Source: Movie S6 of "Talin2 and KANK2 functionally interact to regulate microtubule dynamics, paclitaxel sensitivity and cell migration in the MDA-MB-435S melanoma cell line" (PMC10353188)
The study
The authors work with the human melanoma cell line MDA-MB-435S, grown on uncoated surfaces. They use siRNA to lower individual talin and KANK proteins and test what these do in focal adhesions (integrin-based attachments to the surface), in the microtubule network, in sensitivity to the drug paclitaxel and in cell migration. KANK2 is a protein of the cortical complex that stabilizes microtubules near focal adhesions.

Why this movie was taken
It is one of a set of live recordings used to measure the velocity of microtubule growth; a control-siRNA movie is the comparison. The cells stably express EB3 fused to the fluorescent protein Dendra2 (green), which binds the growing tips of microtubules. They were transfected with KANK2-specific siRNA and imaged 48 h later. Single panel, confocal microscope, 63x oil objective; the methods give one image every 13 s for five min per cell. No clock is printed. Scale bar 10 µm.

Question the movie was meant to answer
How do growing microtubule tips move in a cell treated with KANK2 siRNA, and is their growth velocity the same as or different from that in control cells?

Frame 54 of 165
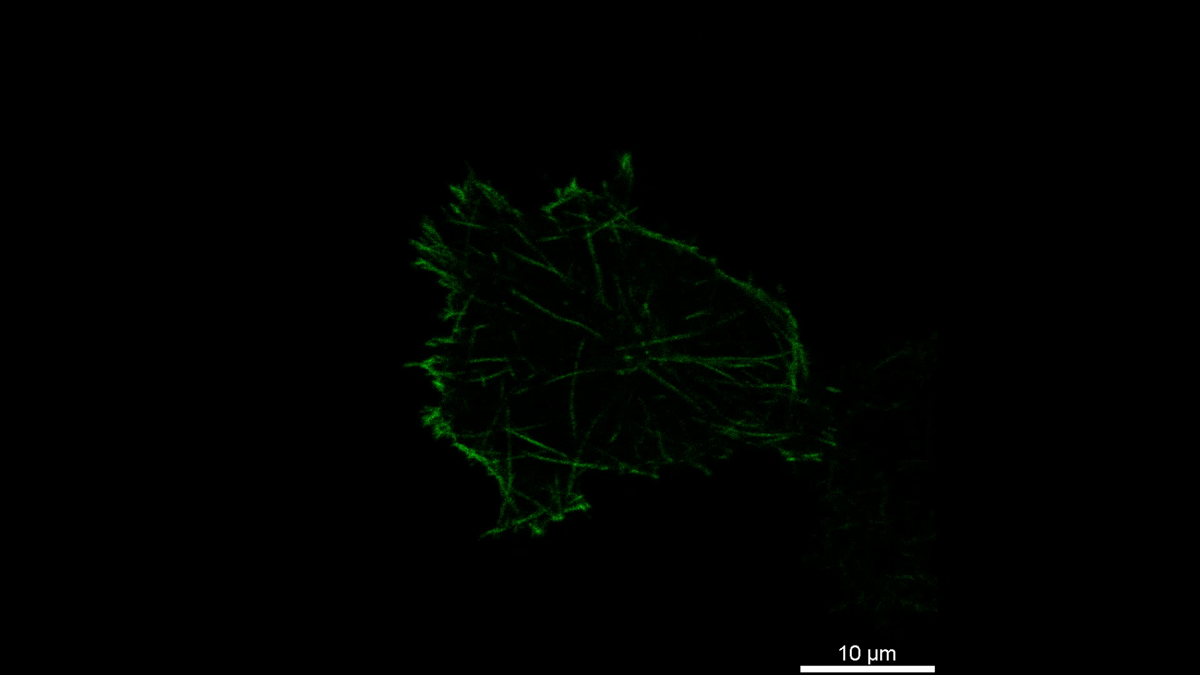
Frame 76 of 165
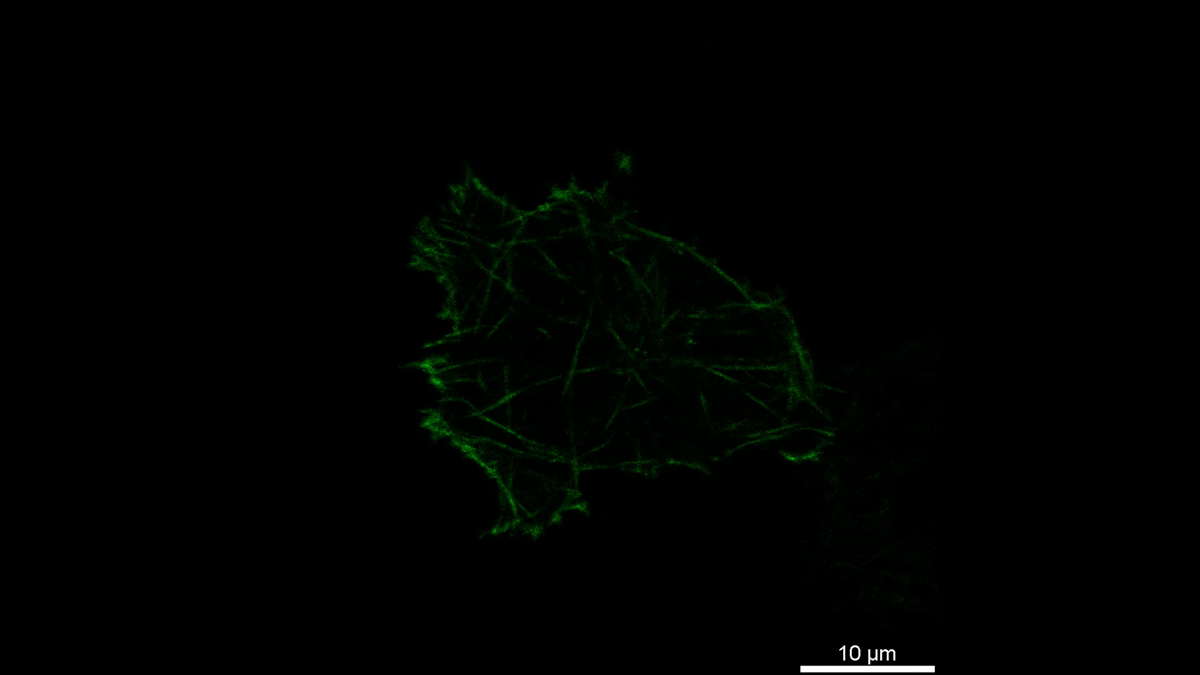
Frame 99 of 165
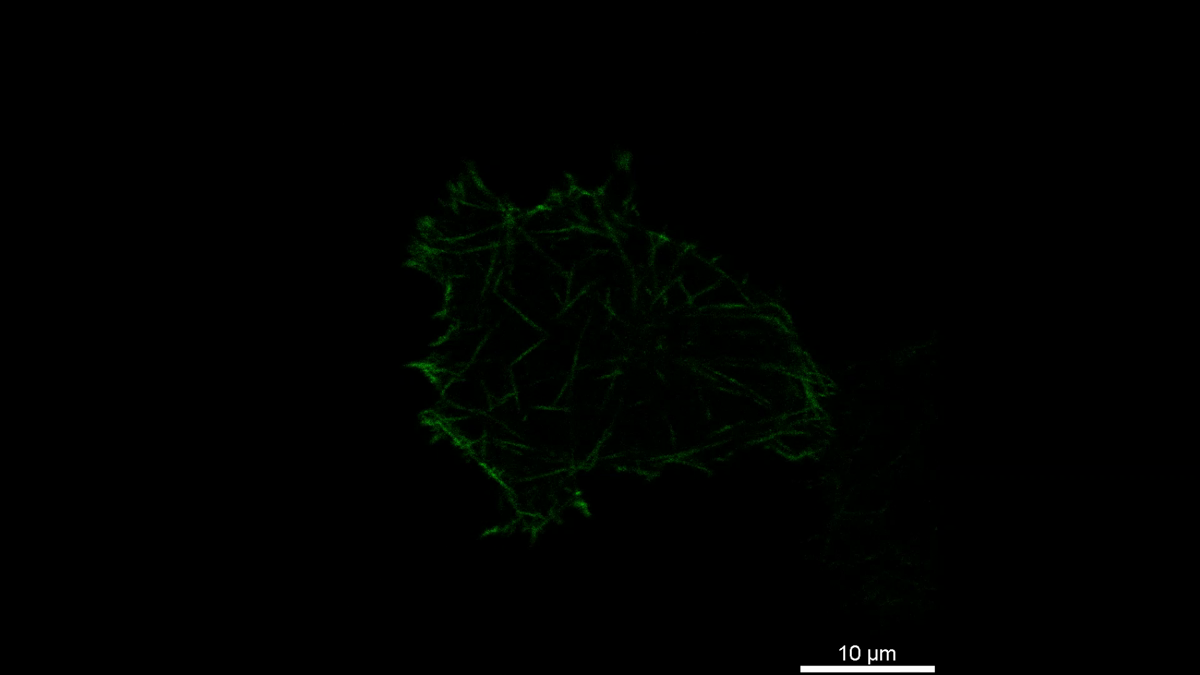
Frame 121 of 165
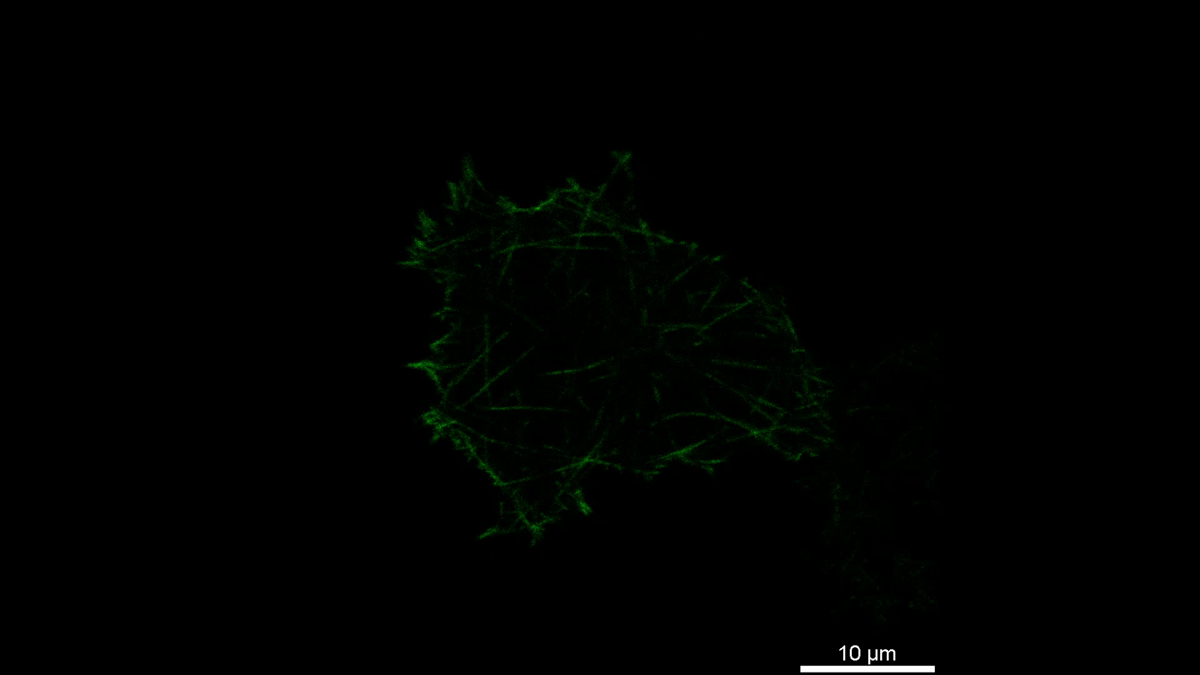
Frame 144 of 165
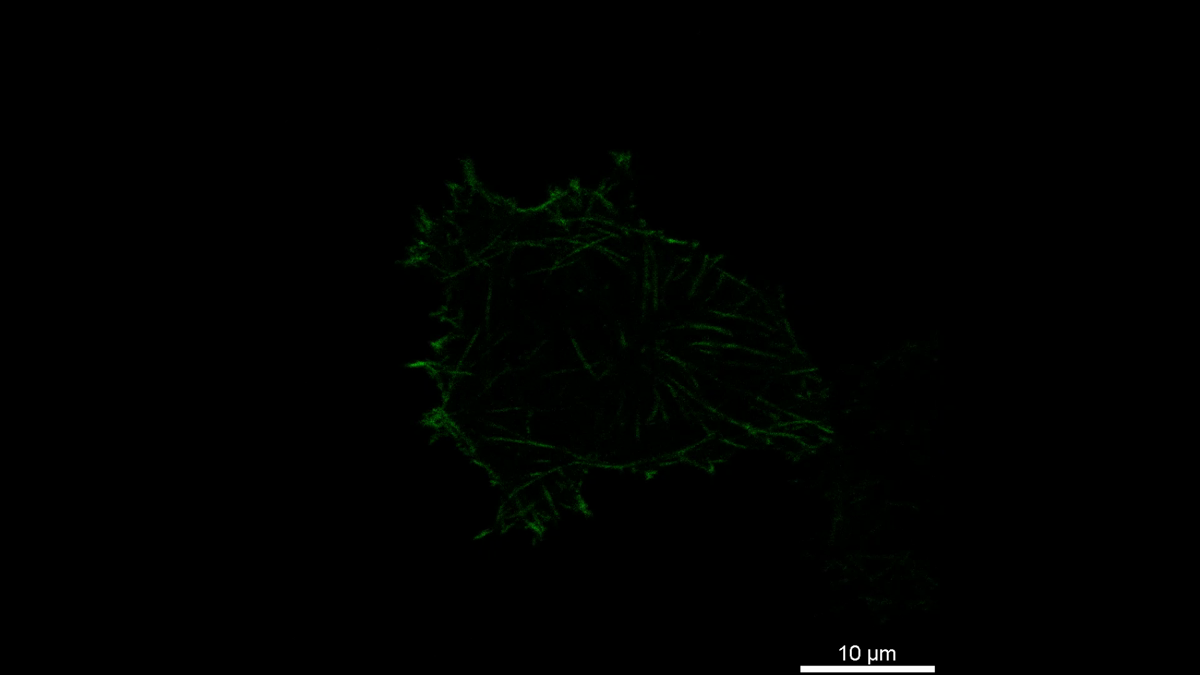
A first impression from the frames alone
Two EB3-marked arms grow out of one nearly fixed corner as an opening V. Seen: a tiny chevron at frame 86 becomes two arms by frames 91-109, both lengthening away from an almost unmoving apex. The upper-left arm then fades first while the lower-left one keeps growing. Known: non-centrosomal nucleation at Golgi membranes or on existing microtubules can create plus ends away from the centre. Inference: two plus ends probably start at one site at nearly the same time. The angle is wide for ordinary augmin branching, so a Golgi or other membrane site, or co-located rescue of two older microtubules, is at least as likely. Chance overlap remains possible.

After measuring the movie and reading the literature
Two microtubules seem to sprout from one spot
In one melanoma cell treated with KANK2 siRNA, a bright dot away from the cell centre became a stub, then a corner, then two microtubule tips growing apart at about 75 degrees; this is one event in six movies, and two unrelated starts that happened to be close cannot be ruled out.

First, what is missing. The claim of one shared birth site needs a tubulin label, a nucleation or Golgi marker, z-planes and faster sampling. None exists, so these tests cannot be run. The one test that could be run, comparing close starts with chance, did not support the claim: about 1.2 close pairs were expected over the six movies and the counter found 1, not this event.

A growing microtubule carries EB3 near its tip, so a short EB3 segment that appears in empty cytoplasm and lengthens can be a new microtubule, a rescued old one, or a tip entering the focal plane.

What is seen is a real event, one in one cell. The file contains 22 distinct images, each shown 7-8 times. The future corner is dark at u5-u7 and nearly so at u8. A dot appears at u9, two images before the reader's first frame, a stub with a second weak spot about 0.5 um away at u10, and a chevron at u11. The arms then lengthen from a corner that scatters by about 0.4 um, at 66-78 degrees; the angle does not open. The upper arm pauses, grows at about 7.6 um/min, stops at 4.2 um and fades. The lower arm appears one image later, grows at about 5.2 um/min and continues to the margin. The starts are successive, not simultaneous.

I favour two tips starting in turn at one non-centrosomal site, at 45%, narrowly over chance proximity at 40%. The shared corner, and the absence of an EB3 tip arriving along either axis, favour one site. The 0.5 um gap between first dot and corner, the lack of excess close pairs, and selection after the fact speak against it. The upper arm lies about 22 degrees from the aster direction, so it may be an older microtubule.

A detector that recovers the target led to no equally clean V in 0 of 5 other movies, by eye; most of its 92 hits looked like crossings or crowding. Two T-like cases, in the 3alphaV and talin1-siRNA movies, are ambiguous, and grouped short segments also appear in control siRNA. Nothing ties the event to KANK2.

The paper uses these movies for growth velocity; the passages read and Fig. 5 do not treat nucleation sites, and the picture of Fig. S8 could not be seen. Nucleation hot spots at the Golgi are known, as are EB3-visible non-centrosomal starts; augmin branches are described as shallow. What is left is one clear example of a known kind of event, of low interest.

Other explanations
1) Two unrelated starts, rescues or entries into the focal plane that are close by chance: about 40%. The counter found 15 isolated growing starts in 459 um2 in this movie: 0.14 close pairs (within 0.8 um and 2 images) expected, 0 counted, because it scored only the upper arm of this V. Over six movies about 1.2 were expected and 1 counted, a talin2-siRNA pair that on enlargement is parallel filaments in a crowded area. Adding this V by hand gives 2 against 1.2. The shared corner argues against chance, but the case was picked after the fact, and starts in crowded areas are missed. Taking the aster centre by eye from a check as about (640,360), the upper arm's backward axis points about 22 degrees off it and the lower arm's about 53 degrees off (hand estimate from a check directions), so the upper arm could be a near-radial older microtubule. 2) Branching from the side or rear of the new upper microtubule: about 10%; the second spot at u10 fits, the 70-78 degree angle is wide compared with the shallow branches described in PMC4947180. 3) One microtubule that bent sharply or broke at u10-u11: about 5%; the continuous hook at u10-u11 fits, growth at both free ends does not. 4) Duplicate frames, drift or compression: below 2%; the event spans at least six distinct images and the corner stays put.

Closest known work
Nearest: PMC4639703 (passages opened), review of Golgi-derived microtubules; says live imaging of nocodazole washout shows nucleation 'hot spots' within a Golgi stack (Efimov 2007). Same: several microtubules from one non-centrosomal spot. Differs: washout, Golgi identified. PMC9782006 (passages opened): GFP-EB3 comets show nucleation points at centrosome and Golgi in BS-C-1 and Vero cells; after washout 47% and 15% of new cytoplasmic microtubules were at Golgi vesicles. Same: EB3-visible non-centrosomal starts; no V pair in the passages read. PMC4074188 (passages opened): Cep192 knockdown shifts nucleation to non-centrosomal sites. PMC4947180 (passages opened): augmin-dependent non-centrosomal nucleation in neurons, with shallow branches not directly visualized there. PMC7063070 (title only): same group's earlier KANK2 paper. Left as new: only one well-resolved example of a wide-angle, successive pair in an untreated-by-washout MDA-MB-435S cell; no new mechanism.

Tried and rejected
Radial-arm V detector with a lax threshold: missed the target and was flooded with near-straight passages; discarded. Skeleton-bend detector: no V in the main movie, so it failed its positive control; its nine hits elsewhere looked like crossings or crowded areas. A stricter radial detector returned nothing, output empty. A faster version recovered the target at u11 (angle 75) as top hit in the main movie, but also gave 13 other hits there and 4, 19, 17, 11 and 27 in 435S, 3alphaV, control, talin1 and talin2: 92 hits in all, 91 displayed in galleries, one low-scoring 435S hit not displayed. Small galleries were judged by eye, by one observer, not blind; seven cases including the target were enlarged. Its raw numbers went against the claim: 14 V hits here against about 5.9 chance pairs would look like an excess, but the hits are mostly crossings, and 435S gave 4 against 3.9; they are not used as evidence either way. Control siRNA also shows short neighbouring segments appearing together at u5 near (622,342): not a V, but grouped starts are not special to KANK2 siRNA. A spot near the apex at u0-u4 could mean a persistent site, but other filaments pass nearby; not relied on.

